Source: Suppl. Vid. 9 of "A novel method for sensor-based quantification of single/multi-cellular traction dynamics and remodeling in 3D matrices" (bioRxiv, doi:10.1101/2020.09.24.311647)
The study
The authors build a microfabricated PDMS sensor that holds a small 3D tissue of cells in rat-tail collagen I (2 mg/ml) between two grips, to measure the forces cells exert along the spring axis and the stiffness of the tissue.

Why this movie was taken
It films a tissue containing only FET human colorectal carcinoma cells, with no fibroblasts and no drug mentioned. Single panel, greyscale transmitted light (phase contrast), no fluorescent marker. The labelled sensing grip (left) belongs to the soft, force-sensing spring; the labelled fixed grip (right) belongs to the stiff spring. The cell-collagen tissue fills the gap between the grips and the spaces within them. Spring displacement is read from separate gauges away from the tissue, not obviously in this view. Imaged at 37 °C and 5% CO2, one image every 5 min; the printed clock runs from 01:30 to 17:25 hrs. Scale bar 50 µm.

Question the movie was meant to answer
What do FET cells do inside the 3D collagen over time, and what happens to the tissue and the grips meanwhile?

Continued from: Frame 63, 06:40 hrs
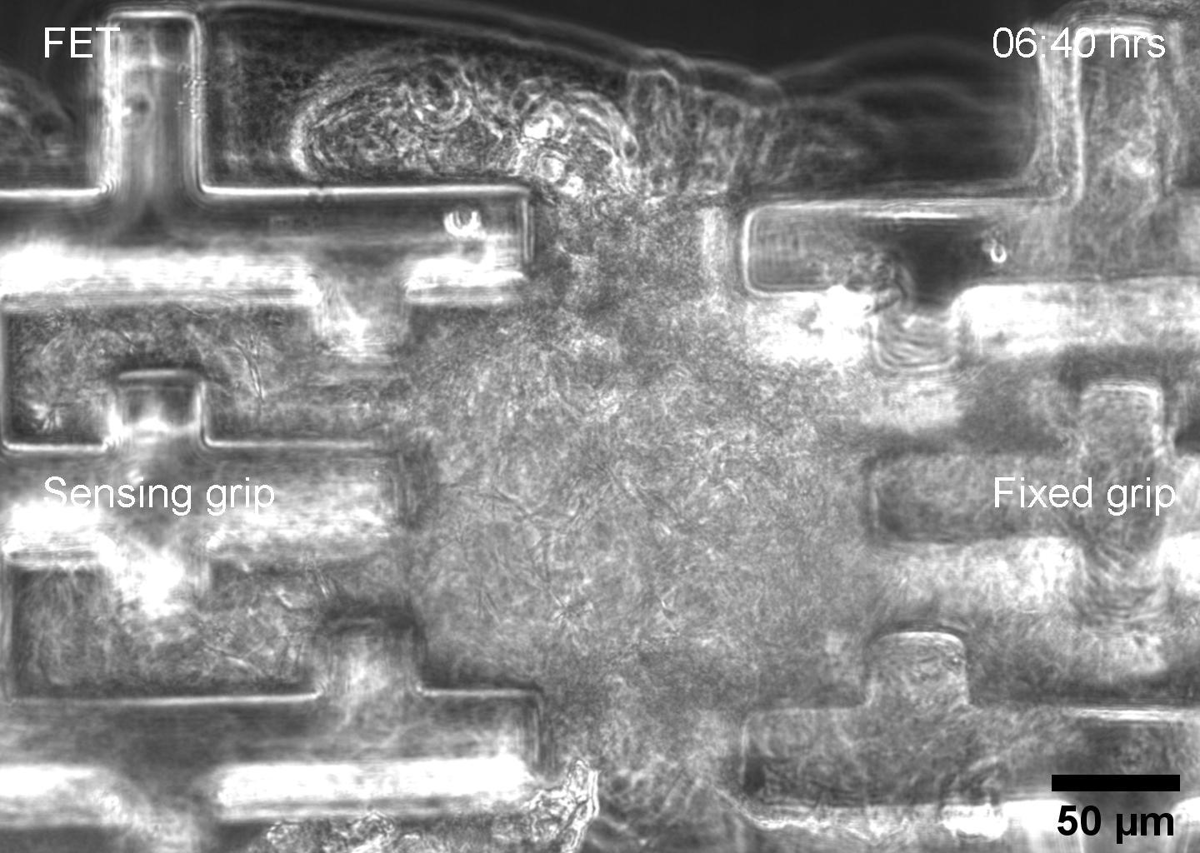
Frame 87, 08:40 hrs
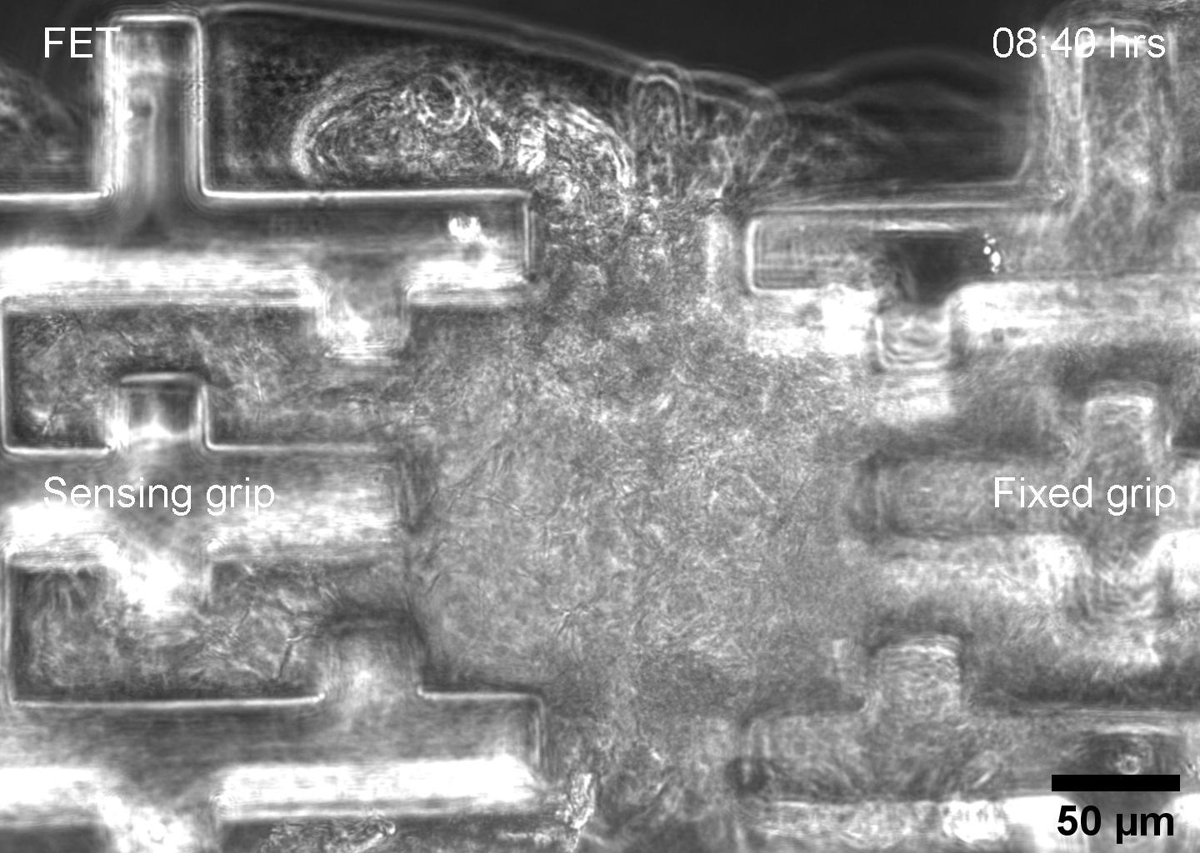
The FET cells at the free edge are still rearranging as a cohesive group. Beside the tip of the upper sensing arm, the mound flattens and its rim smooths, while a round profile in the adjoining dome becomes a distinct ring. The ring lies where a rounded profile already stood at 01:30, so it is probably the same cells coming back into focus. Nearer the fixed grip, a rounded, finger-like bulge also grows clearer from about 07:40. It too was there at 01:30, at the same place and reaching the tissue's outer surface, so it is a lasting feature and not a new extrusion or a passing bleb. In the neck below, the gel turns coarsely mottled. Cells settling or moving into the collagen is possible, though no cell border or leading protrusion confirms it.

Deeper down, a branching strand running from the tip of the middle sensing arm persists through the interval, so it is a real fibre or bundle, although slow refocusing hides when it formed. A small star-like convergence of fibrils keeps its place, with no cell visible at its centre. The gap closes by about another 1 µm, to roughly 6 µm in all, so slow shortening continues alongside the cells' shape changes.

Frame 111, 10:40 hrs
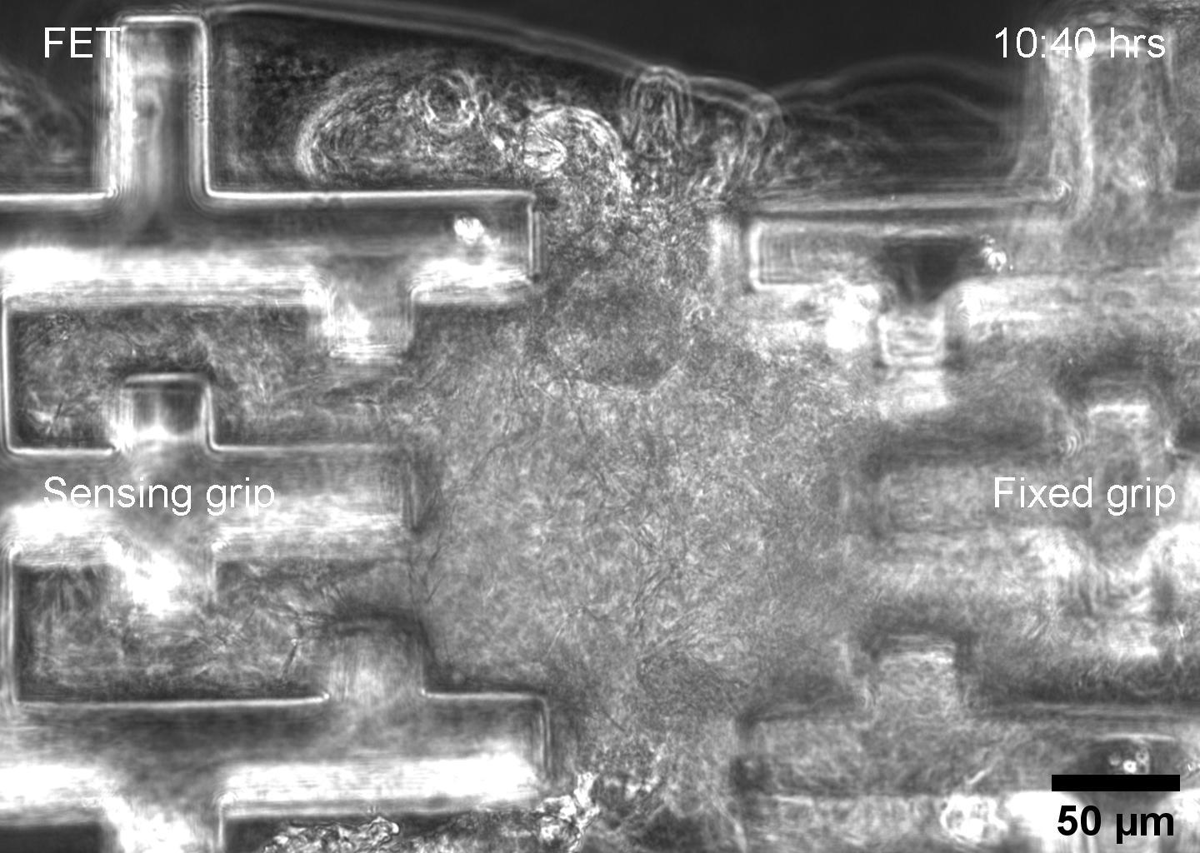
The FET cells now probably form a cohesive mass in the neck between the upper arms. The mottled material there resolves into a darker, rounded lobe with a smooth convex border facing the central collagen. The border becomes recognisable by about 09:20 and sharpens afterwards with little further advance, so slow bulging into the gel, compaction of cells already there, or refocusing could each contribute. A smooth front without spikes fits cells held together by junctions better than single-cell invasion, and strengthens my 08:40 suggestion of cells in the neck. Individual cell borders are still unresolved.

At the free edge, the mound beside the sensing arm flattens around 10:00, then rounds up again by 10:40. This reversible shape change suggests fluctuating cortical tension, while the neighbouring finger-like bulge keeps its place.

The sensing grip moves about 1.5 µm toward the fixed grip, which stays put, so the gap closes by about that much, a little faster than over the previous six hours, to roughly 8 µm in all. Collagen beside the sensing grip travels with it while the far half barely moves. Weak contraction fits, though passive gel shrinkage is not excluded. Strands in the gap sharpen without forming a grip-to-grip cable.

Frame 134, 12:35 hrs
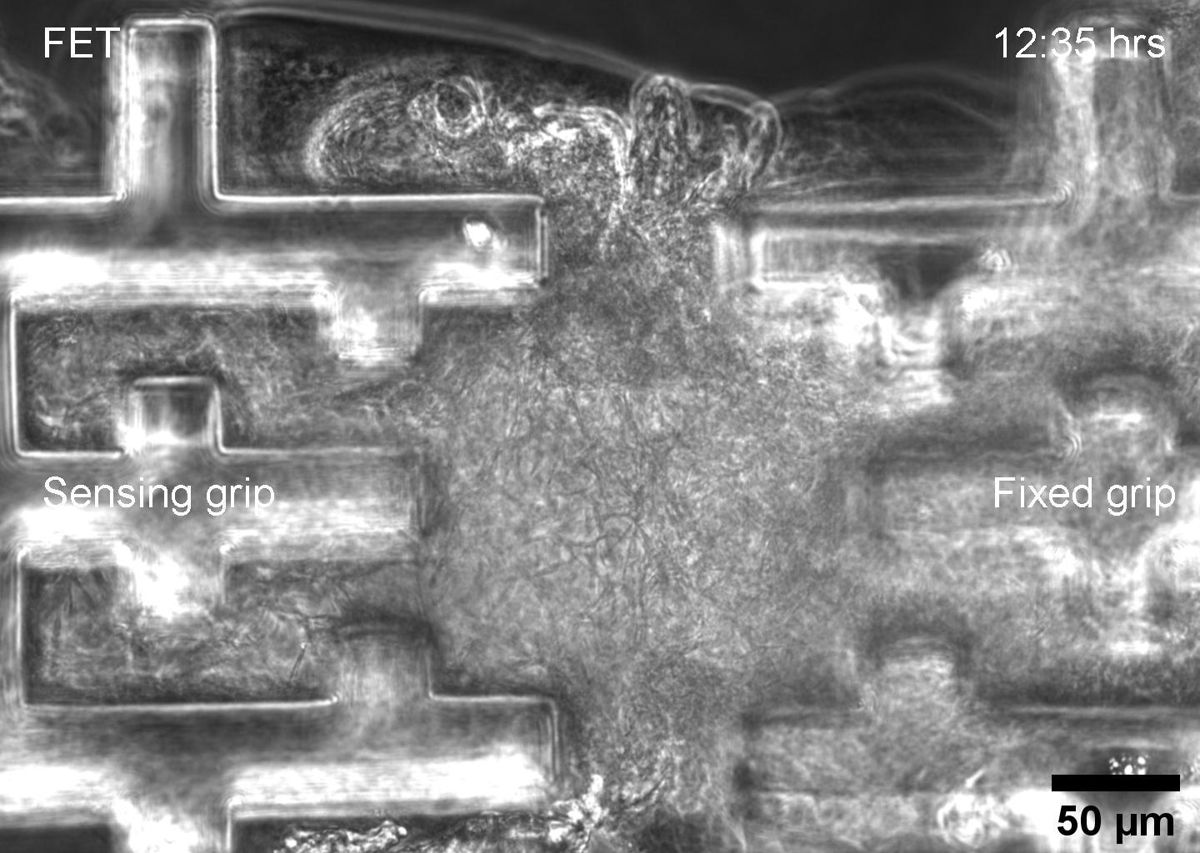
The FET tissue is now shortening faster than at any time since the first hour, further evidence that these carcinoma cells can tension the matrix without fibroblasts. The sensing grip creeps about 3 µm toward the fixed grip, which does not move, so the gap closes by roughly 3 µm, about twice the rate of the previous two hours, and by close to 11 µm since 01:30. A stage shift would carry both grips equally. Collagen beside the sensing grip moves with it, collagen at mid-gap moves less than 1 µm and the far half stays still, so most of the shortening lies in the sensing half. The slow, gradual approach suits cells building actomyosin tension on collagen, though passive gel shrinkage or spring drift is possible without a cell-free control.

At the free edge, the mound beside the sensing arm loses its rounded top and becomes a low, granular mass whose rim continues into the neck, while the two finger-like bulges keep clear outlines. The dark lobe in the neck is well bounded until about 11:20, then broadens and blurs, through cell spreading or defocus. Central strands sharpen but form no grip-to-grip cable, so the load is probably shared across a diffuse network.

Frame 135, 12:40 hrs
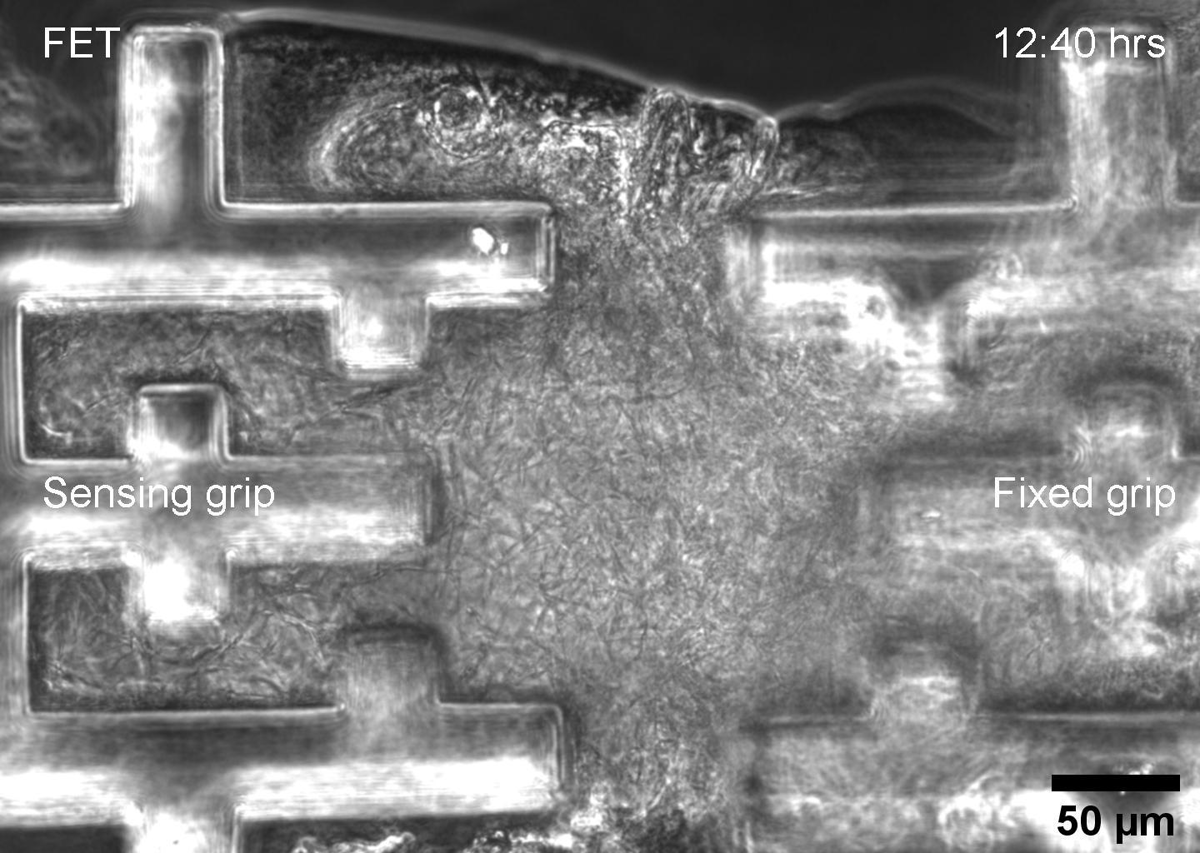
The tissue neither tightens nor relaxes visibly in these five minutes. Both grips move together by about 3 µm along the spring axis and several micrometres sideways, as a stage shift would move them. The gap between the grips stays nearly the same, so the shortening reached by 12:35 is held rather than increased.

A simultaneous refocus reveals a dense mesh of fine, crossing fibrils across the gap and between the sensing arms. They run in many directions, without a grip-to-grip cable, supporting a diffusely shared load. Short oblique strands persist below the upper sensing arm, perhaps local alignment, but no attached cell is visible.

The FET cells at the free edge remain a cohesive, flat-topped granular mass, its straight side facing the finger-like bulges. The bulges project less distinctly, probably because of focus rather than retraction. The neck now looks fibrous and mottled without a clear convex border, so my 10:40 reading of a cohesive cell lobe there is less secure.

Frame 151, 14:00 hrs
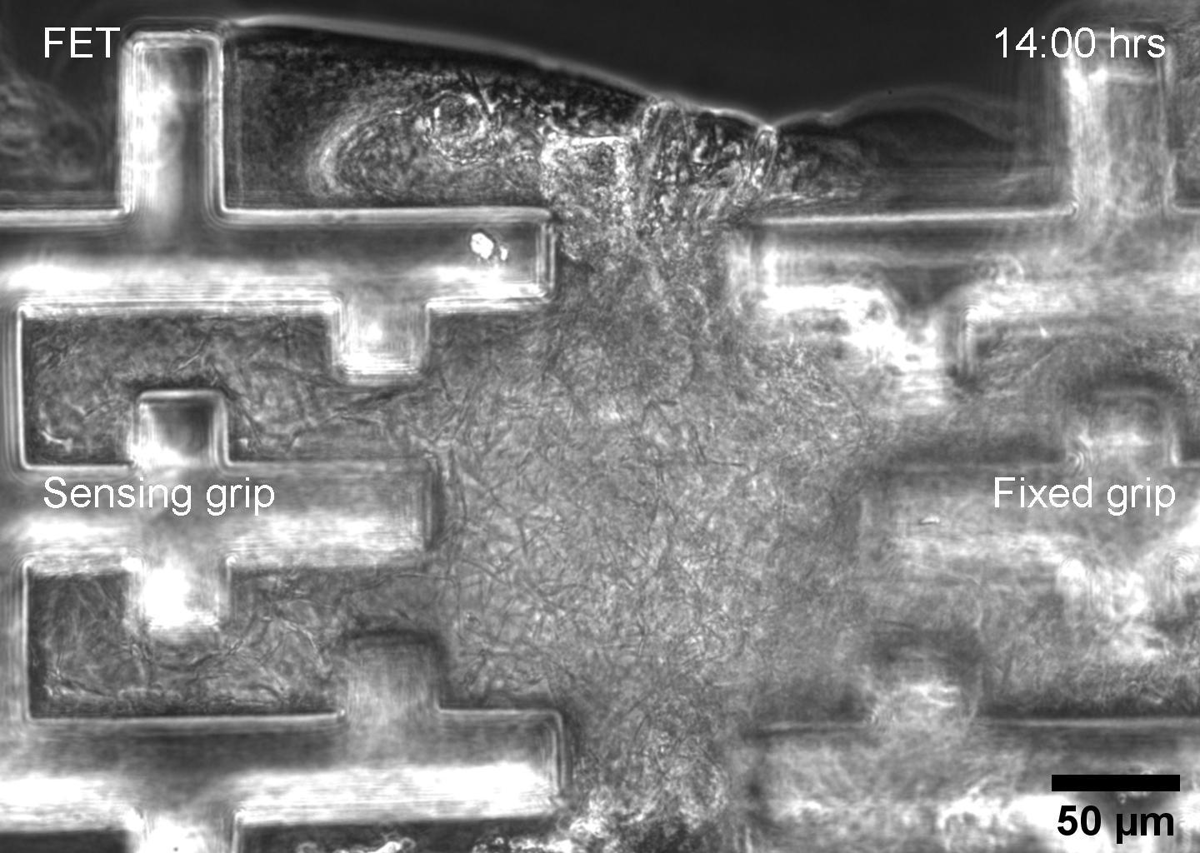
The tissue is holding its earlier shortening, not adding to it. Over 80 minutes both grips move sideways together by about 2–3 µm, as a stage shift would carry them, while the gap between them stays the same to within a few tenths of a micrometre. The cells' tension and the spring's resistance may be near balance, although an unchanged gap could also mean the earlier closure was passive.

The FET cells at the free edge remain cohesive. Their finger-like bulges lie a few micrometres lower relative to the grips and merge into a lower outer contour, probably through settling or cortical tightening. Granular material toward the fixed grip becomes clearer, but spreading is not established. The flat-topped mass beside the sensing arm keeps its straight top and side throughout; only near 14:00 does its border next to the arm sharpen and make it a squarish profile, so it is probably a small group of cells.

A rounded border returns in the neck by about 13:15, with a bright patch at its deep edge. By 14:00 the patch lies roughly 5 µm deeper relative to the sensing arm, so a cell lobe there may be bulging into the gel, although focus could contribute. Curved strands between the sensing arms sharpen without converging on cells, fitting gradual refocusing better than new bundling.

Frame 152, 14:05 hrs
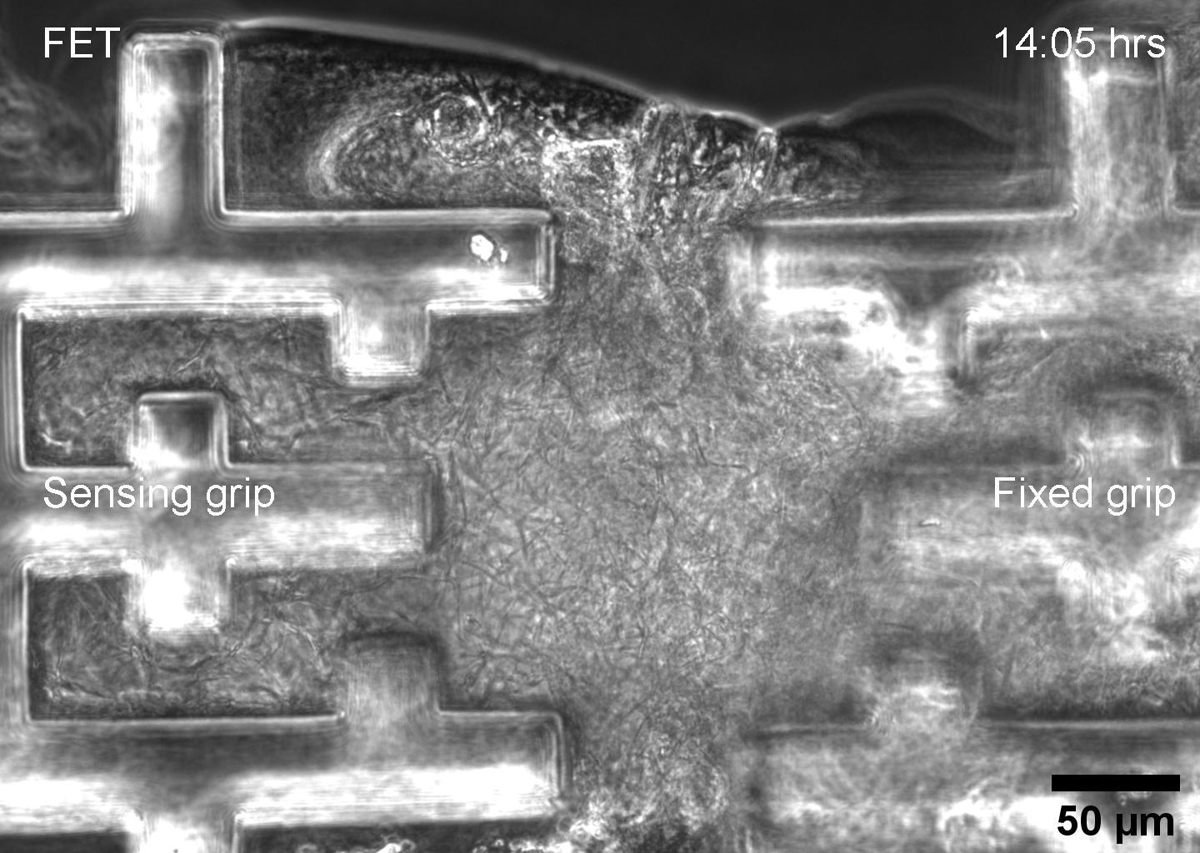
The tissue holds its shortening through these five minutes, with no visible tightening or relaxation. Both grips keep their spacing within error, and a shift of well under a micrometre carries them and the collagen together. The oblique strand below the upper sensing arm and the crossing fibrils around the middle arm keep their shape and direction, so no local pull is strong enough to rearrange the network visibly. That fits steady, diffusely shared tension, but a passive network would look the same over so short a time.

The FET cells at the free edge stay cohesive, and their finger-like bulges neither extend nor retract clearly. The squarish profile beside the upper sensing arm keeps its form with a softer upper border, and the neck border and its bright patch stay in place. The slow pace agrees with the earlier repacking, which became recognisable only over tens of minutes to hours.

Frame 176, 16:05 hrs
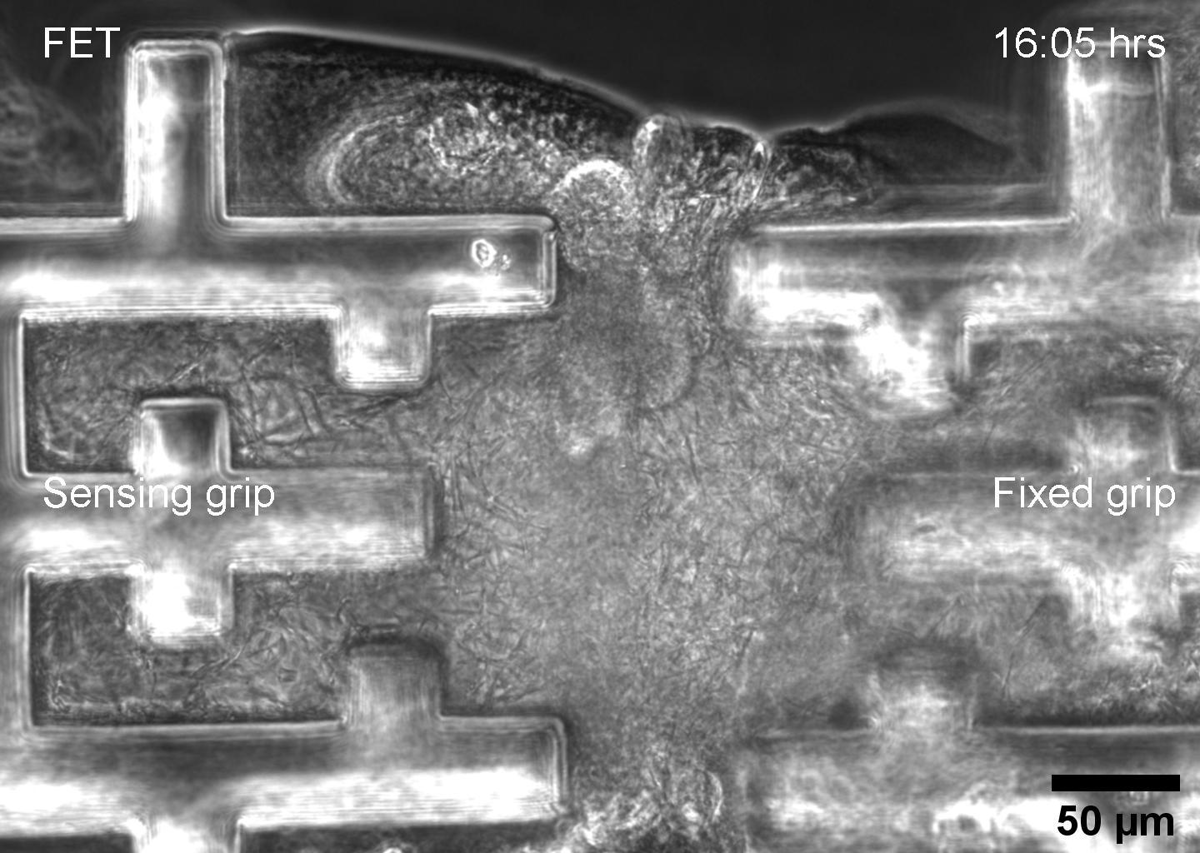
The FET cells are rounding up as cohesive groups beside and within the neck. The squarish profile at the tip of the upper sensing arm holds a flat top until about 15:05, tilts and curves by 15:45, and is a smooth dome by 16:05, its top several micrometres lower relative to the arm. Such progressive rounding is hard to explain except by cells. At about 30 µm across, it is probably a small cluster, its surface smoothed by cortical actomyosin and cell–cell adhesion.

Below it, the convex lobe border grows clearer. The bright patch at its deep edge brightens by 14:25, becomes a curved front, and lies roughly 5–9 µm deeper relative to the arm by 16:05. This strengthens the case for a cell lobe bulging collectively into the gel, although refocusing contributes and no spiky leader cell is visible.

The gap closes by a little over 1 µm, now partly because the fixed grip drifts toward the sensing one, and the collagen between them converges. Shortening has resumed, but slowly. The cells' reshaping is therefore far more evident than the added tissue contraction.

